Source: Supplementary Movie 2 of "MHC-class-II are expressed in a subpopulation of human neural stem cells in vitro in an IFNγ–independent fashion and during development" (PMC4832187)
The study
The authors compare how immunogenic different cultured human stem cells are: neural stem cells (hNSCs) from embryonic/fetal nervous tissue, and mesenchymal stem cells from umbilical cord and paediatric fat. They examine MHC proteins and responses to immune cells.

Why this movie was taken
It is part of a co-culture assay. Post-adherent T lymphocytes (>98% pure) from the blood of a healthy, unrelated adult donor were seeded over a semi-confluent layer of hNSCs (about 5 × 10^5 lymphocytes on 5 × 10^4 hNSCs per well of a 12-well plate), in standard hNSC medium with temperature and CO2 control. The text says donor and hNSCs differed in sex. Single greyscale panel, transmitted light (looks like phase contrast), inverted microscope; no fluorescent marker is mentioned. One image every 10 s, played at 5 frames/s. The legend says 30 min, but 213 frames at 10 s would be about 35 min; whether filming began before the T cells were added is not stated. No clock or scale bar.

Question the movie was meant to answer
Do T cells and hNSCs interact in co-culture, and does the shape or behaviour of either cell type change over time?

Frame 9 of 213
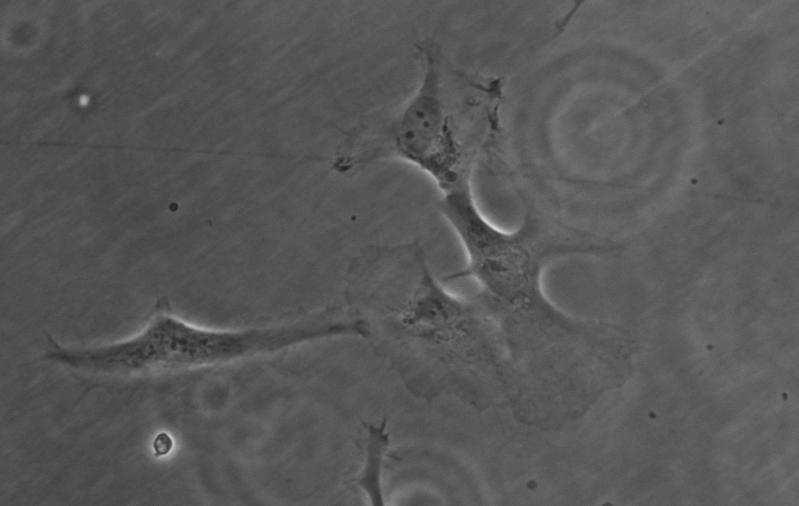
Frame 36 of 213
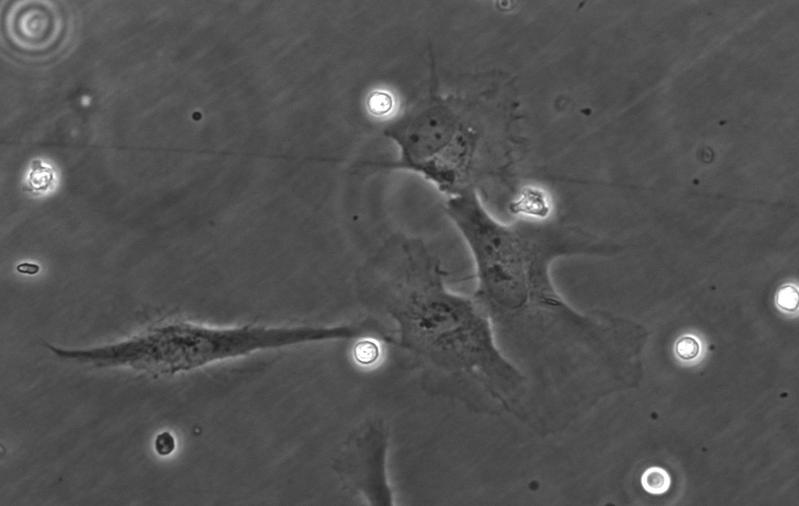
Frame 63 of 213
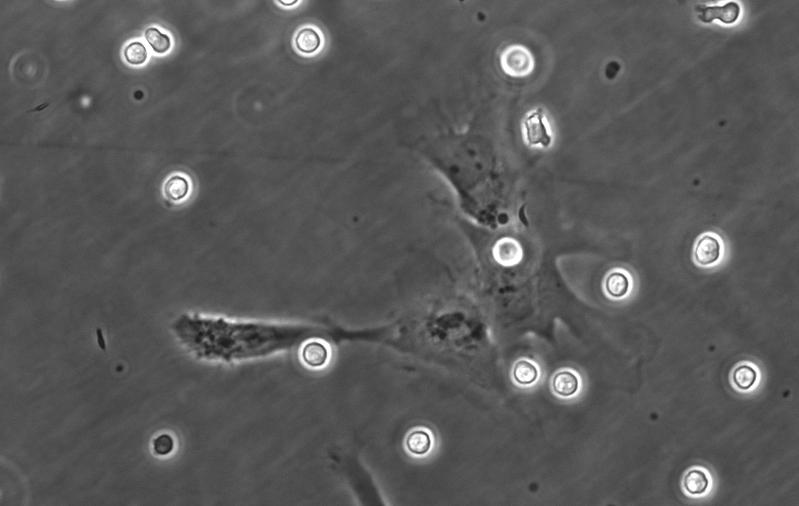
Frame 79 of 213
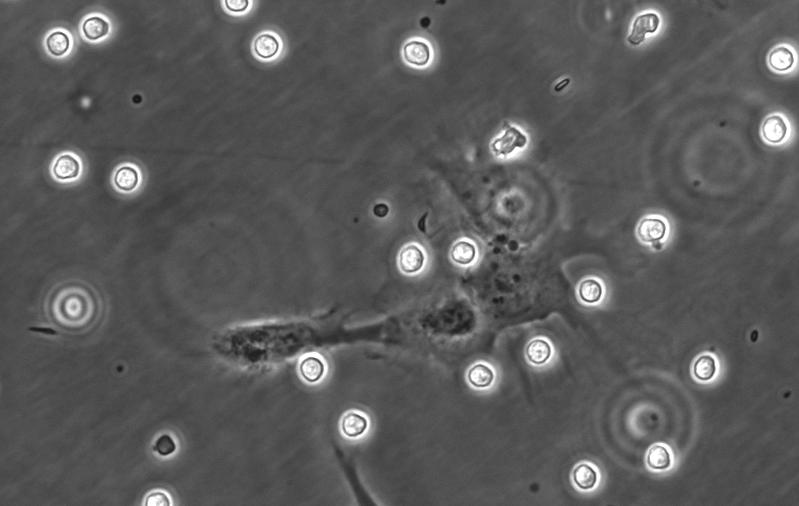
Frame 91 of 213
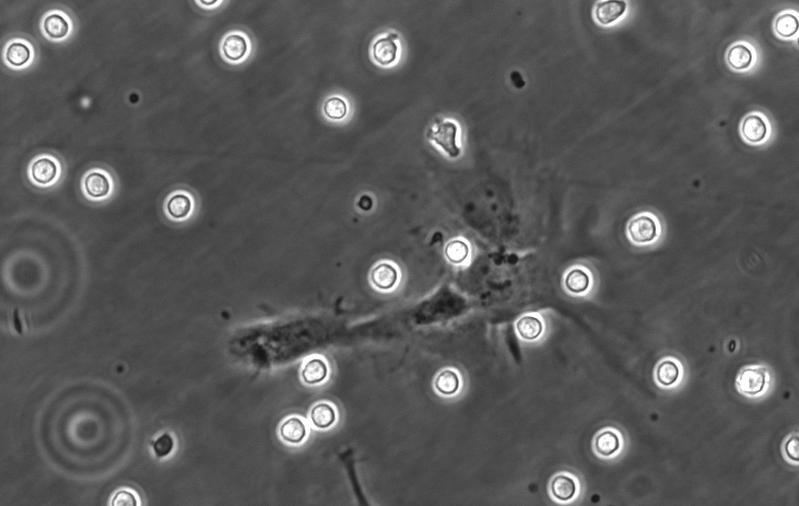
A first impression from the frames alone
Separate hNSCs go through a similar contract-then-respread cycle. Frames: after the suspension goes in, the chain loses lamellae and compacts. Meanwhile the lower process, with no visible link to the chain, narrows from a broad end (about 49-63) to a thin spike (79-110) and is only a ragged remnant by about 123. It then reopens as a ruffled arc (158-186) and stays spread. The chain's new lamellae appear from about 147 and the collapsed cell flattens from about 186. Known: serum-type lysophospholipids give transient ROCK-dependent rounding in human neural progenitors. Inference: a shared, self-limiting cue in the medium (carried lipid, cooling, osmolarity), to which each cell recovers at its own rate, fits better than local T-cell attack. T cells did pass the tip of the lower process, so it is not strictly contact-free.

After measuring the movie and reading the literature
One shrunken stem cell starts flattening again
After blood lymphocytes were added, human neural stem cells pulled in their edges, and the one cell that balled up in this film was flattening again by its end, while a separate cell's tip widened, thinned and reopened out of step; the cause was not tested.

The first reader proposed that separate neural stem cells share a contract-then-respread cycle set off by something in the medium. The tests this needs (medium alone, supernatant, fixed cells, inhibitors) are not in these files. The two that could be run came out against it: the one separate process that reopened was out of step with the chain (0 of 1), and the cycle appears in neither other movie (0 of 2).

What is seen: the suspension arrives between frames 8 and 9. Thin lamellae of two chain cells start withdrawing about 20 to 60 s later, before any blood cell has settled on them, though floating cells drift overhead. The left cell pulls in its rear, is a bright ball by about frame 135, and is flattening from about frame 184 to the end. That is 1 of 1 balled-up cell in this movie; its recovery is incomplete, judged by eye, and a neighbour's lamella may contribute.

The lower process does narrow and reopen: its core is 16 px wide at frames 51-60, 6 px at 81-110, and its tip then becomes a ruffled fan. But it began at 8 px and first broadened while the chain was losing lamellae. It reopened about ten minutes before the chain cell flattened. A blood cell sat on its tip at frames 14-18. It shifted sideways, only its tip is in view, and the baseline is 80 s, so ordinary motility is possible. An upper-right process withdrew without a settled cell near its visible part, but was already retracting before the addition.

In Movie 1, neither of two balled-up cells re-spreads within 55 frames, and one rounds late while neighbours carrying T cells stay spread. This speaks against a uniform bath cue, against simple contact, and gives no support for recovery. In Movie 3, fat-derived cells keep their shape for about eight minutes. Both films are short.

The paper says shrunken hNSCs "then died". Figure 4A shows this field and ends at 17 min with the cell rounded; the later frames show it flattening, which the passages I read do not mention. This concerns one cell and does not overturn the paper's count.

A retraction triggered by adding the suspension is my leading explanation at about 40%; contact effects and coincident motility are close rivals. Lysophospholipids give a similar but slower response in human neural progenitors. The cause remains untested.

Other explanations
1. Contact-triggered but reversible retraction by T cells or other blood cells: about 30%. FOR: a cell on the lower tip at f14-18; others gather on the chain; Movie 1 asynchrony; reversible sublethal CTL damage is known (PMC8410835). AGAINST: 2 chain cells withdraw lamellae before settled contact; neighbours with T cells on them stay spread in Movie 1 (by eye, not counted).

2. Independent motility or growth-cone cycling, coincident with the addition: about 25%. FOR: 80 s baseline; out of phase; upper-right tip retracting beforehand; sideways shift. AGAINST: chain withdrawal begins within about a minute of the addition.

3. Lethal attack, the paper's reading: about 5% for the balled-up cell in this movie. AGAINST: it is flattening at f184-213. FOR: film ends before its fate is known, and 0 of 2 balled cells in Movie 1 re-spread. Not a judgement on other cells in the study.

Focus/contrast artefact: the f8-9 contrast drop affects thin lamellae, and T cells brighten late (slight focus change from about f186), but tracked edge movement and the fan are not explained by this.

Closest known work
PMC2621239 (opened), nearest: LPA/S1P cause transient, ROCK-dependent rounding of human ES-derived neural progenitors; vehicle does nothing. Same: cell class, reversible retraction. Differs: defined lipid; peak about 5 h, recovery 18 h. It cites rounding at 5 min with recovery by 20 min in neural lines.
PMC8410835 (passages opened): reversible sublethal CTL damage with survival; tumour targets, damage reporters.
PMC8100528 (passages opened): human CD8 T cells on human astrocytes and neurons; no such cycle in the passages read.
PMC4319716 (abstract only): allogeneic PBMCs promote hNSC proliferation.
Left as new: only that, in this paper's own movie, the 1 balled-up cell used to illustrate shrinkage is flattening after the last frame that the figure shows.

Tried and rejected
Texture segmentation of chain and lower-process area failed because fixed background stripes were included. A background-subtracted version also outlined background, so its area curve was discarded. A first width scan often locked on a stripe near x 297 and was replaced by a tracked FWHM, noisy at f131-175. Movie 3 f1 and odd dark frames were not used for timing. Could not resolve whether the final lamella belongs wholly to the formerly rounded cell or partly to its neighbour. Neighbours staying spread in Movie 1 were judged by eye, not counted.

